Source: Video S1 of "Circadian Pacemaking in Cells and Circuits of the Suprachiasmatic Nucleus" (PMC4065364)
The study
The authors review how the suprachiasmatic nucleus (SCN) of the hypothalamus, the principal circadian pacemaker of the mammalian brain, keeps time, considering clock-gene feedback loops, calcium and cAMP signalling inside neurones, and signalling between neurones. Much of the work uses mouse SCN slices kept in culture and imaged live.

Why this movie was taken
It illustrates long-term imaging of two reporters in the same organotypic SCN slice, recorded for 4 days. GCaMP3 is a fluorescent sensor of intracellular calcium (brighter when calcium rises), delivered to slices by adeno-associated virus. Per1-luc is a bioluminescent reporter of transcription of the clock gene Per1. Three panels show the individual channels and their merge; from the caption order and the colours, left is GCaMP3 (green), middle is Per1-luc (magenta) and right is the merge. No drug treatment is mentioned. Frame interval, clock time at the start, slice orientation and scale are not given.

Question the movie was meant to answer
How do intracellular calcium and Per1 expression each change over several days, where in the slice, and how do the two signals relate in time?

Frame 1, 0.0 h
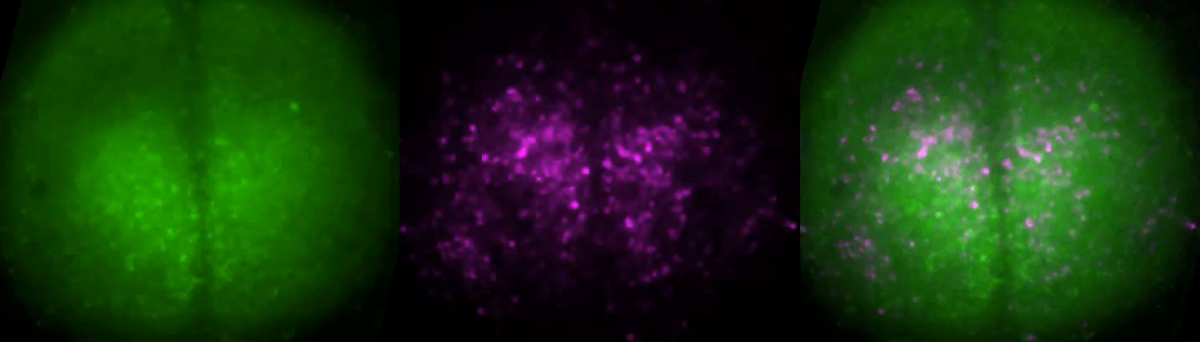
This slice holds the paired suprachiasmatic nuclei, two dense clusters of small neurones flanking the third ventricle, whose line is probably the dark midline seam. Each neurone carries a molecular clock in which CLOCK and BMAL1 drive *Per* and *Cry* genes, and the PER and CRY proteins later suppress that transcription, giving a cycle of about 24 h. Other work shows that firing, calcium and cAMP follow this loop and feed back on it, partly through CREB acting at the *Per1* promoter, while neuropeptides such as VIP hold the cells in step. The movie tests how the calcium and *Per1* rhythms align in the same tissue over days.

Both outputs are detectable now. GCaMP3 is strongest in the two nuclei beside the midline, where bright cell bodies stand out from a haze that probably combines neurites and out-of-focus cells. Per1-luc resolves into many separate cells of very unequal brightness, densest in one part of each nucleus, and this zone only partly overlaps the brightest GCaMP3 area. The neurones may therefore differ in phase, although uneven viral expression or reporter level could do the same. One frame cannot say whether either signal is rising or falling; luciferase also persists, so its light lags transcription.

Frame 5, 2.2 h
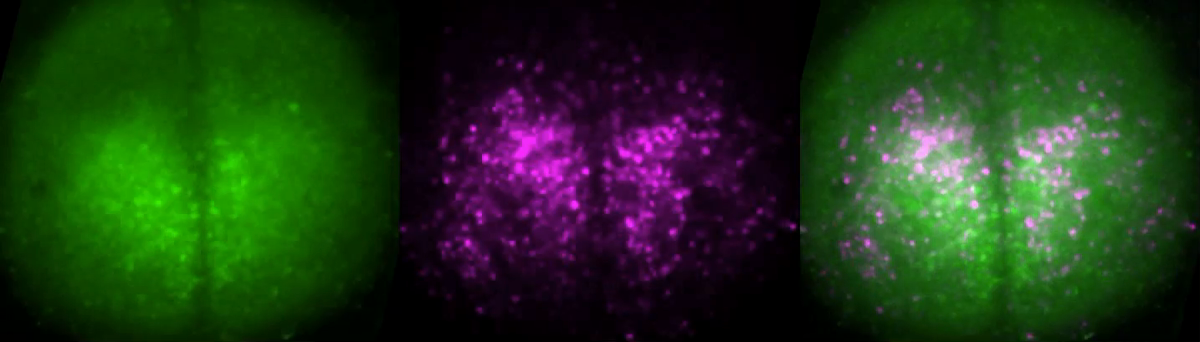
The *Per1* loop is in its rising phase across both nuclei. Per1-luc climbs steadily over about two hours, mostly in neurones that were already glowing, while many faint neighbours in the densest cluster and further along the midline become easier to see. Rising light means luciferase is being made faster than it is lost, so the *Per1* promoter is already active, probably driven by CLOCK/BMAL1 with CREB adding to it. By comparison with other SCN slices, this would be the first half of the subjective day.

Calcium increases alongside, but more modestly: GCaMP3 brightens within the nuclei, most clearly beside the midline, while the surrounding tissue hardly changes. That restriction argues against a global change in illumination. The joint rise fits electrical activity and calcium entry supporting *Per1* transcription, but neither signal has peaked, so the order of the two rhythms is still open. Brightening is fairly synchronous between left and right, though cells remain very unequal.

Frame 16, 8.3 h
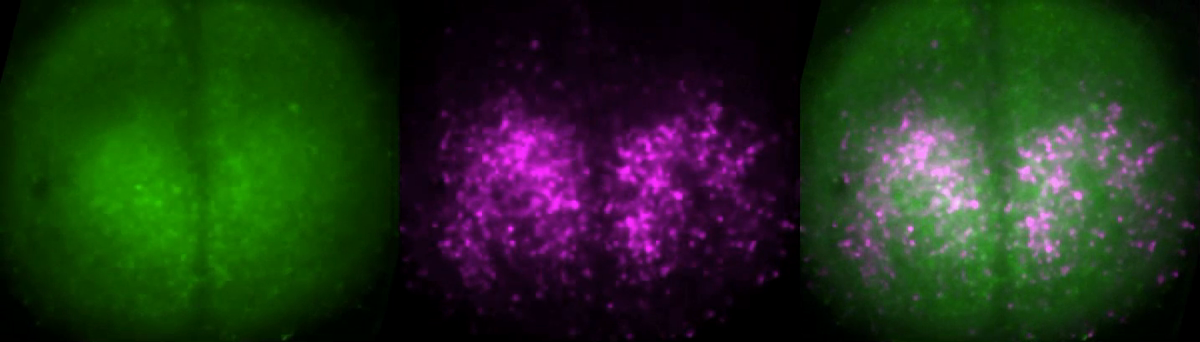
Calcium has passed its peak and is falling across both nuclei, while the *Per1* rhythm crests later and begins to turn down. GCaMP3 holds until about 3-4 h and then fades, most clearly in the cell bodies beside the midline. Per1-luc keeps building to about 4-6 h and is dimmer in its densest cluster by 8.3 h. The earlier note should be refined: calcium was already near its maximum at 2.2 h, probably nearer the middle of the subjective day. Part of the delay may come from the time needed to make and clear luciferase, so it does not prove that calcium drives *Per1*.

The neurones do not turn over together. As the early cluster fades, cells further along the midline and toward the lateral edges hold or gain signal, evening out each nucleus. This fits a phase wave, as seen in other SCN slices. Accumulating PER/CRY repression and waning firing probably underlie the two declines, though neither is measured here.

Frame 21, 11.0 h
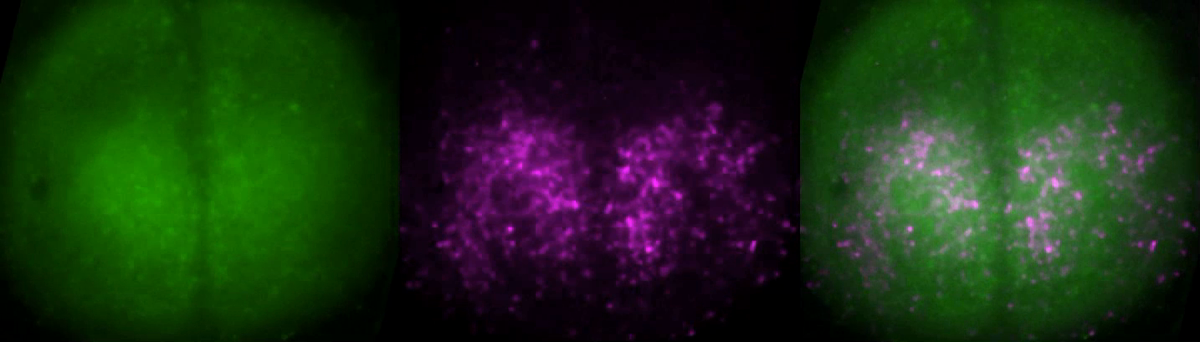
Both nuclei are now in the falling phase of the *Per1* cycle. Per1-luc dims steadily from 8.3 to 11.0 h in almost every neurone, so luciferase is being lost faster than it is replaced. PER/CRY repression of CLOCK/BMAL1, with less calcium/CREB drive, probably accounts for this, but enzyme already made keeps glowing and hides how far transcription has dropped.

The early cluster loses about 30% of its light, as do the neurones beyond its outer edge. A few bright neurones beside the midline of the partner nucleus lose only about 10-15%, through later phase, a shallower rhythm or slower decline. A dim hollow near the cluster stands out as its surroundings thin, but it has been about 40% dimmer than its rim since recording began, so it marks few or weakly reporting *Per1* cells rather than an extra loss.

Calcium is further along: the cell bodies that stood out in GCaMP3 blend into a smooth haze that changes little by the end, so most neurones have probably reached their low-calcium phase. GCaMP3 haze is as strong over the hollow as elsewhere in the nucleus, so baseline GCaMP3 brightness is a poor guide to *Per1* level.

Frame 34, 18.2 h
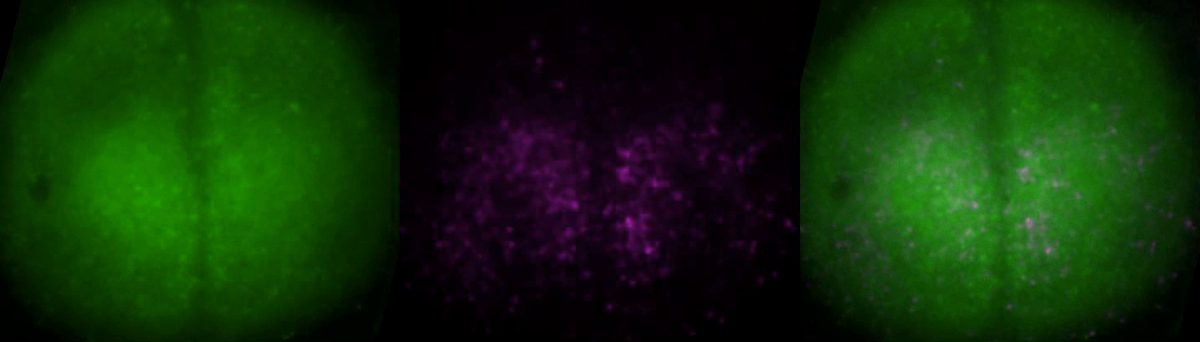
*Per1* output is running down toward its trough while calcium rests on its low floor. Per1-luc falls in nearly every neurone throughout the interval, with larger steps before about 14 h and smaller ones after. Almost no group of cells turns upward, as expected if PER/CRY repression holds while existing luciferase decays.

The fall is uneven. The early cluster keeps about 40% of its 11.0 h light and thins to a faint haze, while the brightest neurones beside the midline in the partner nucleus keep 50-60% and remain distinct. Reporter strength alone would scale both down alike. One of these cells crested about as early as the cluster and others up to 2 h later, so a shallower rhythm or slower decline explains their persistence better than a shared late phase.

GCaMP3 stays low and smooth. The nuclei brighten by only about 1% after 14 h, no more than the tissue around them, so this is not evidence of a calcium recovery. A long calcium trough with a shorter peak is also the waveform reported in other SCN slices (PMC3666084). Low calcium while *Per1* runs down fits weak electrical drive during the repression phase.

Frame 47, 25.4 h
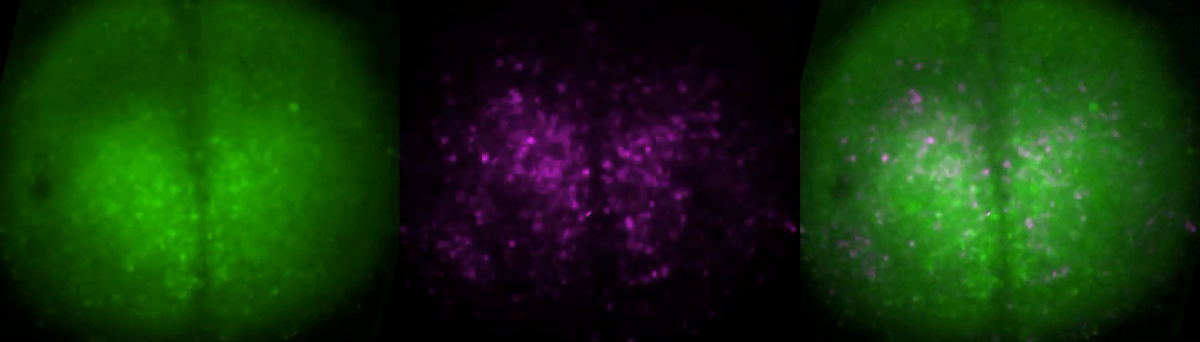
The *Per1* loop passes its trough and starts a second cycle, so both nuclei keep time without any outside cue visible here. Per1-luc sinks to its minimum at about 21-22 h, edges up in scattered neurones by 23 h, then climbs steeply to 25.4 h. PER/CRY repression has probably lifted, letting CLOCK/BMAL1 restart transcription. The pattern now resembles the rising phase of the first hours, as expected for a cycle near 24 h.

Neurones beyond the early cluster's outer edge and at the same end of the partner nucleus restart first and gain two- to threefold, while the cluster nearly doubles. Several late-fading neurones near the midline of the partner nucleus barely change or still fall. This repeated order supports stable phase differences. The leading end is probably dorsal, since in other SCN slices activity starts dorsomedially beside the third ventricle (PMC3666084).

GCaMP3 changes little until about 22 h, then cell bodies brighten along both sides of the midline, including where Per1-luc is sparse. Calcium's upswing and the first *Per1* gains thus begin within about an hour of each other, so any calcium lead at the trough is short.

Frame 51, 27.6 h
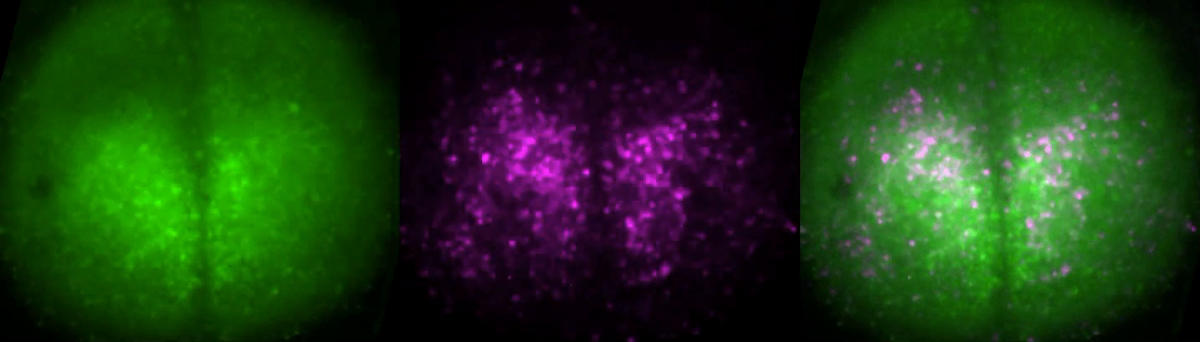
The *Per1* loop is in full transcriptional upswing in both nuclei, with luciferase synthesis still outpacing its loss. Per1-luc climbs through the whole interval without slowing, so its peak is still ahead. CLOCK/BMAL1 is probably acting on a largely derepressed promoter, with calcium/CREB input reinforcing it.

The dense early cluster again gains strongly, by more than half, and fills in between its cells, partly with light from cells out of focus. Neurones across the body of the partner nucleus brighten as much, but those lining its midline edge gain only about half as much in proportion. They rose strongly in the previous interval, so they are probably nearer their crest, although a shallower rhythm could contribute.

Calcium rises too: GCaMP3 brightens by about 13% in both nuclei, and cell bodies stand out more, while surrounding tissue gains only about 3%. The brightest calcium signal extends along the midline beyond the *Per1* cluster. Both rhythms are therefore rising together, and this interval cannot show which peaks first.

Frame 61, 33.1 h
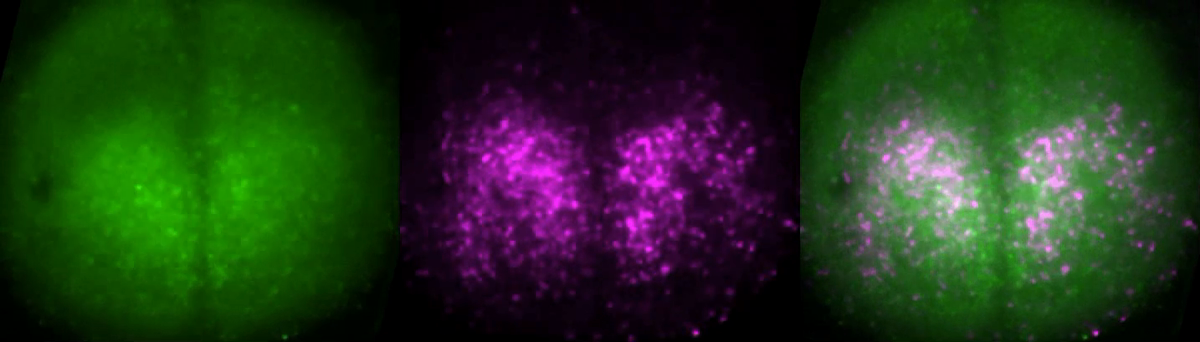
The second cycle repeats the order of the first: calcium turns down while *Per1* output is still cresting. GCaMP3 stays near its maximum until about 29-30 h, then fades across both nuclei, leaving a few bright cell bodies beside the midline. Per1-luc keeps building to a broad crest at about 30-32 h and has started to dim in the dense early cluster by 33.1 h. Calcium thus leads by roughly 2-3 h again, although luciferase synthesis and persistence still add to that gap. Both turning points recur about 25 h after the first, consistent with a near-24 h clock.

Neurones at the early cluster's outer edge, farthest along the midline, fade first, while those toward the opposite end and lateral edges fill in and hold their signal. This supports a repeating phase wave, probably maintained by intercellular coupling, which is not tested here. Waning calcium/CREB drive and accumulating PER/CRY probably close the transcriptional phase.

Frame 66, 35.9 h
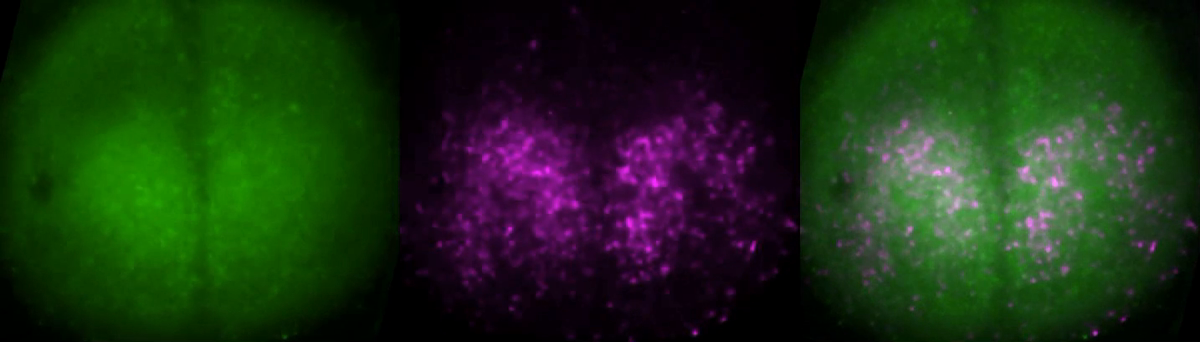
The slice enters the falling phase of its second *Per1* cycle, with luciferase again being lost faster than it is made. Per1-luc dims step by step in most neurones, probably because PER/CRY now represses the promoter while calcium/CREB drive wanes. This closely matches the decline at 8-11 h, one cycle of roughly 25 h earlier.

The early cluster loses more than a quarter of its light and thins to a haze with a few bright cells. The brightest neurones beside the midline in the partner nucleus lose only 10-18%, as they did last time. Their light never reached the display limit, so this is not saturation. They crest anywhere from about the cluster's own time to about 2 h later, and what they share is a shallower rhythm, so rhythm depth or slow decline explains them better than one common late phase.

GCaMP3 fades slightly further, and the last bright cell bodies beside the midline sink into the haze by about 35 h. Most neurones are probably approaching low calcium while plenty of luciferase remains, so calcium still leads the reporter.

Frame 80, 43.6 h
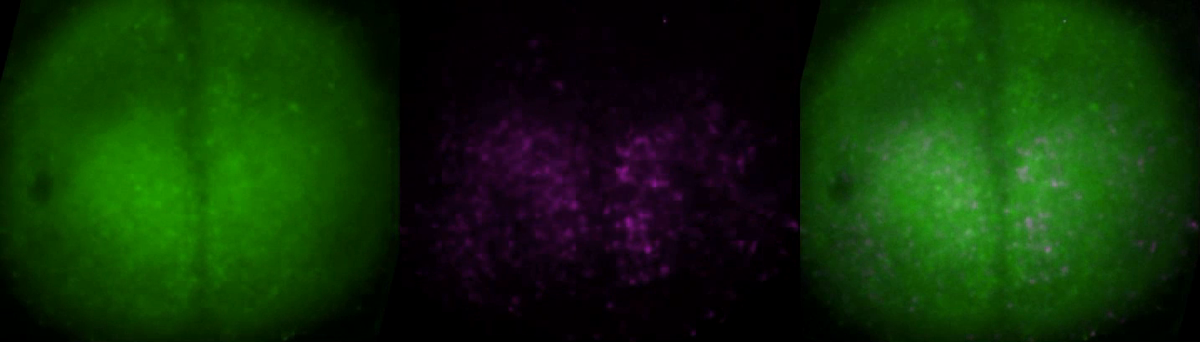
*Per1* output runs down toward its second trough while calcium again stays on its low floor. Per1-luc dims through the whole interval in nearly every neurone, with the larger losses before about 41 h. This fits sustained PER/CRY repression while existing luciferase is lost.

The early cluster fades to a faint haze with about 40% of its 35.9 h light, and lateral neurones also lose most of theirs. The bright cells beside the midline in the partner nucleus fade too, so they are rhythmic, yet they keep about 55% and stay the most distinct. A shallower rhythm or slower decline fits best, with a somewhat later phase in some of them.

GCaMP3 stays low and smooth to about 41 h and then brightens by only 1-2%, equally in the nuclei and in the tissue around them. The same small, tissue-wide change accompanied the previous trough, so it does not show that calcium recovers before *Per1*. Calcium has now been low for about 8 h, which supports a waveform with a long trough and a short peak. Most neurones are therefore probably in their quiet phase while the reporter runs down.

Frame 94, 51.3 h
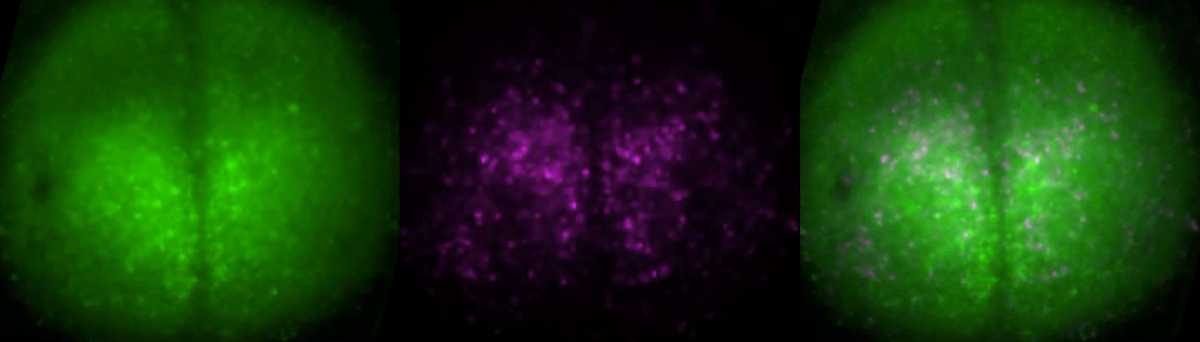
The *Per1* loop passes its second trough and begins a third cycle, so the clock sustains itself through two full rounds of repression and release. Per1-luc sinks to its minimum at about 46-48 h, roughly 25-26 h after the previous trough, then climbs steeply from 48.6 to 51.3 h. CLOCK/BMAL1 has probably regained the promoter as PER/CRY are cleared.

The first neurones to reappear, by 48.6 h, are scattered at the early cluster's outer edge and at the same end of the partner nucleus, where light rises about 2.5-fold by 51.3 h; the cluster itself nearly doubles. Several late-fading cells in the partner nucleus are still dim or unchanged, again favouring a stable phase order.

GCaMP3 stays nearly flat to 46.3 h; small cell bodies emerge beside the midline at about 47.4-48.6 h and then brighten sharply. Calcium precedes *Per1* here by about an hour at most. Its brightest cells extend along the midline where Per1-luc is sparse, so the two outputs differ regionally.

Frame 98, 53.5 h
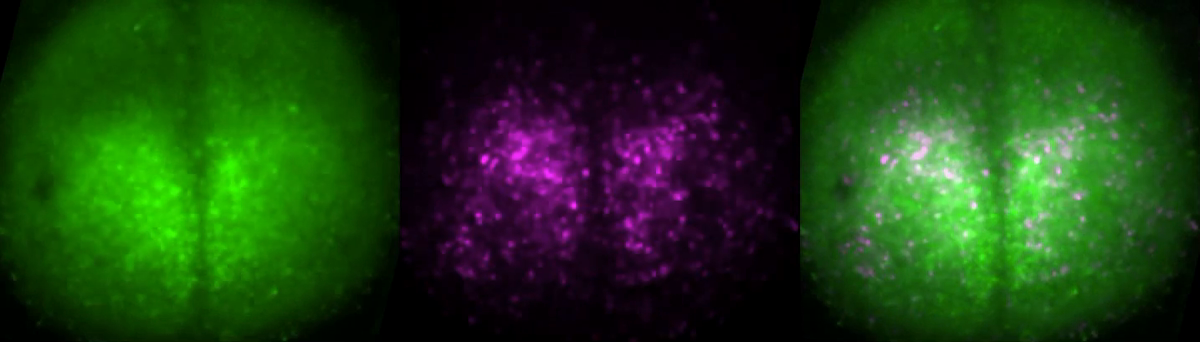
The *Per1* loop is in the upswing of its third cycle, and luciferase is still accumulating faster than it is lost. Per1-luc climbs at every step to 53.5 h, so its crest is still ahead. This resembles the state at 27.6 h, about 26 h earlier, though slightly dimmer; the second crest was also about 8% below the first. The loop thus keeps its period while the reporter signal begins to shrink. CLOCK/BMAL1 is probably driving a promoter now largely free of PER/CRY.

The early cluster gains about half again: its bright neurones intensify and the space between them fills with light. Neurones in the body of the partner nucleus match it, while the small cells lining its midline edge gain about a quarter. That order has now appeared in three rises, so it belongs to the cells or their circuit position, through phase, rhythm depth or reporter level.

Calcium is also still climbing. GCaMP3 gains about 13% in both nuclei, a large part of its shallower daily swing, and cell bodies become more distinct rather than less. Its peak is higher than at any earlier time, so calcium signalling is not fading with the *Per1* reporter, although growing GCaMP3 expression could add to the level.

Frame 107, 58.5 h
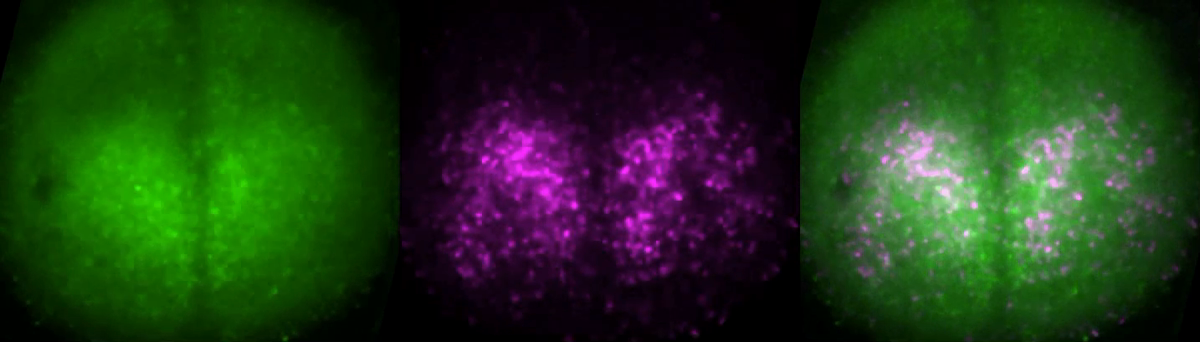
Calcium turns down while *Per1* output reaches its crest, the third time the slice has run through this order. GCaMP3 holds near its plateau until about 55 h, then fades steadily across both nuclei, leaving a smoother haze with a few distinct cell bodies. Its recovery after each earlier fall argues against bleaching as the main cause, so less firing and calcium entry are more likely.

Per1-luc keeps building to about 56-57 h and then flattens, with the early cluster perhaps starting to dim by 58.5 h. Luciferase gain and loss are therefore near balance, and transcription itself has probably already slowed as PER/CRY accumulate. Calcium again leads by roughly 2 h, part of which is reporter delay. Both turning points come about 25-26 h after the previous ones.

Late gains are clearest outside the early cluster: neurones toward the lateral edges and farther along each nucleus brighten and hold, as the phase wave predicts.

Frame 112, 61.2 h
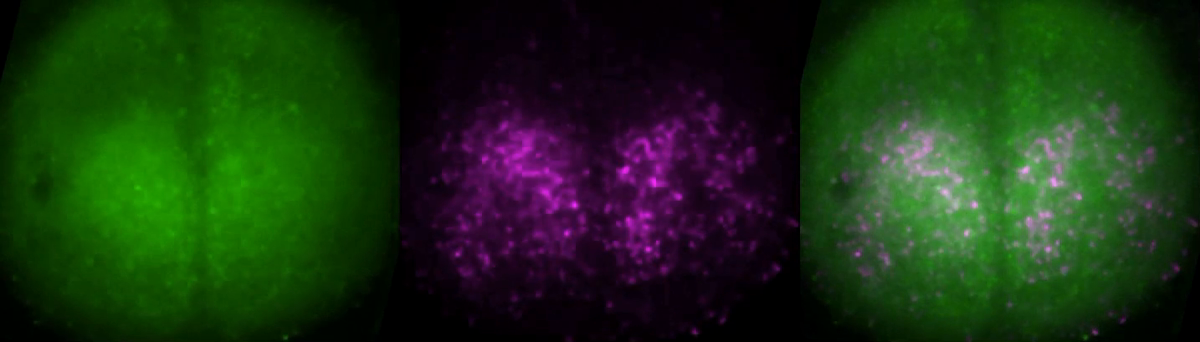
The slice enters the falling phase of its third *Per1* cycle, about 25 h after the same stage near 36 h. Per1-luc dims at nearly every step from about 59 h. Luciferase loss now exceeds synthesis, probably because PER/CRY hold down the promoter while calcium/CREB drive fades.

The early cluster again loses most: its brightest groups of neurones thin out and sink toward the surrounding glow. Many neurones beside the midline in the partner nucleus, and scattered cells farther along both nuclei, dim less and now stand out. Repeating this order a third time without visible drift suggests that the cells share one period while keeping their offsets, as a coupled network would, though coupling is not tested here and unequal rhythm depth could contribute.

Calcium is further into its decline. GCaMP3 fades in both nuclei and most distinct cell bodies beside the midline merge into the haze, while the surrounding tissue changes less. Most neurones are therefore probably nearing low calcium, with considerable luciferase still present.

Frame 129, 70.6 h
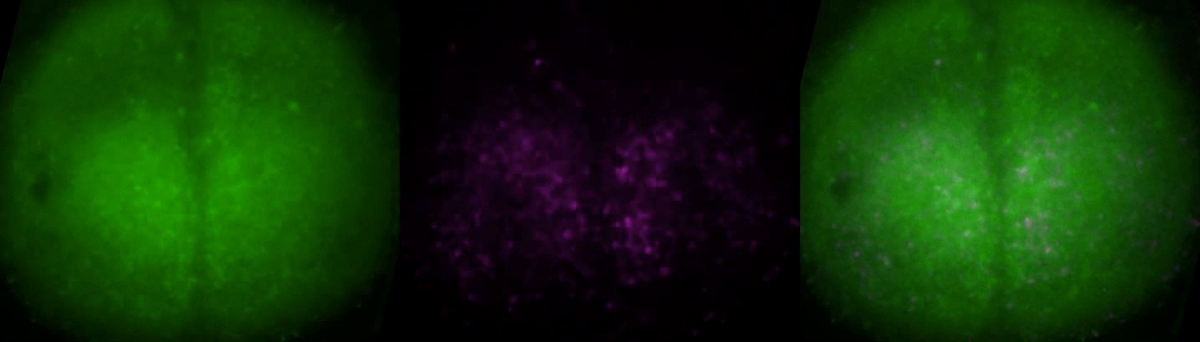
*Per1* output runs down toward its third trough while calcium rests at its low level. Per1-luc dims throughout both nuclei, with larger losses before about 66 h, as expected if PER/CRY repression holds while existing luciferase is lost.

The early cluster sinks to a haze with little more than a third of its 61.2 h light, while the bright neurones beside the midline of the partner nucleus keep 50-60% and stay distinct. This is the third time, and it again favours a shallower rhythm or slower decline in those cells, some of which also peak late. One isolated cell beyond the cluster's outer edge does the opposite: it nearly triples, against the general fall. It was also brightest near 21 and 50 h, 7-10 h ahead of the main crests, so it is rhythmic but out of phase with the nuclei.

GCaMP3 is lowest at about 63-68 h and then rises by only 1-2%, no more in the nuclei than in the tissue around them. Calcium therefore shows no clear recovery of its own before *Per1* output. It has kept this floor for about 8 h, as in the previous two cycles, so the calcium trough is long and its peak comparatively brief.

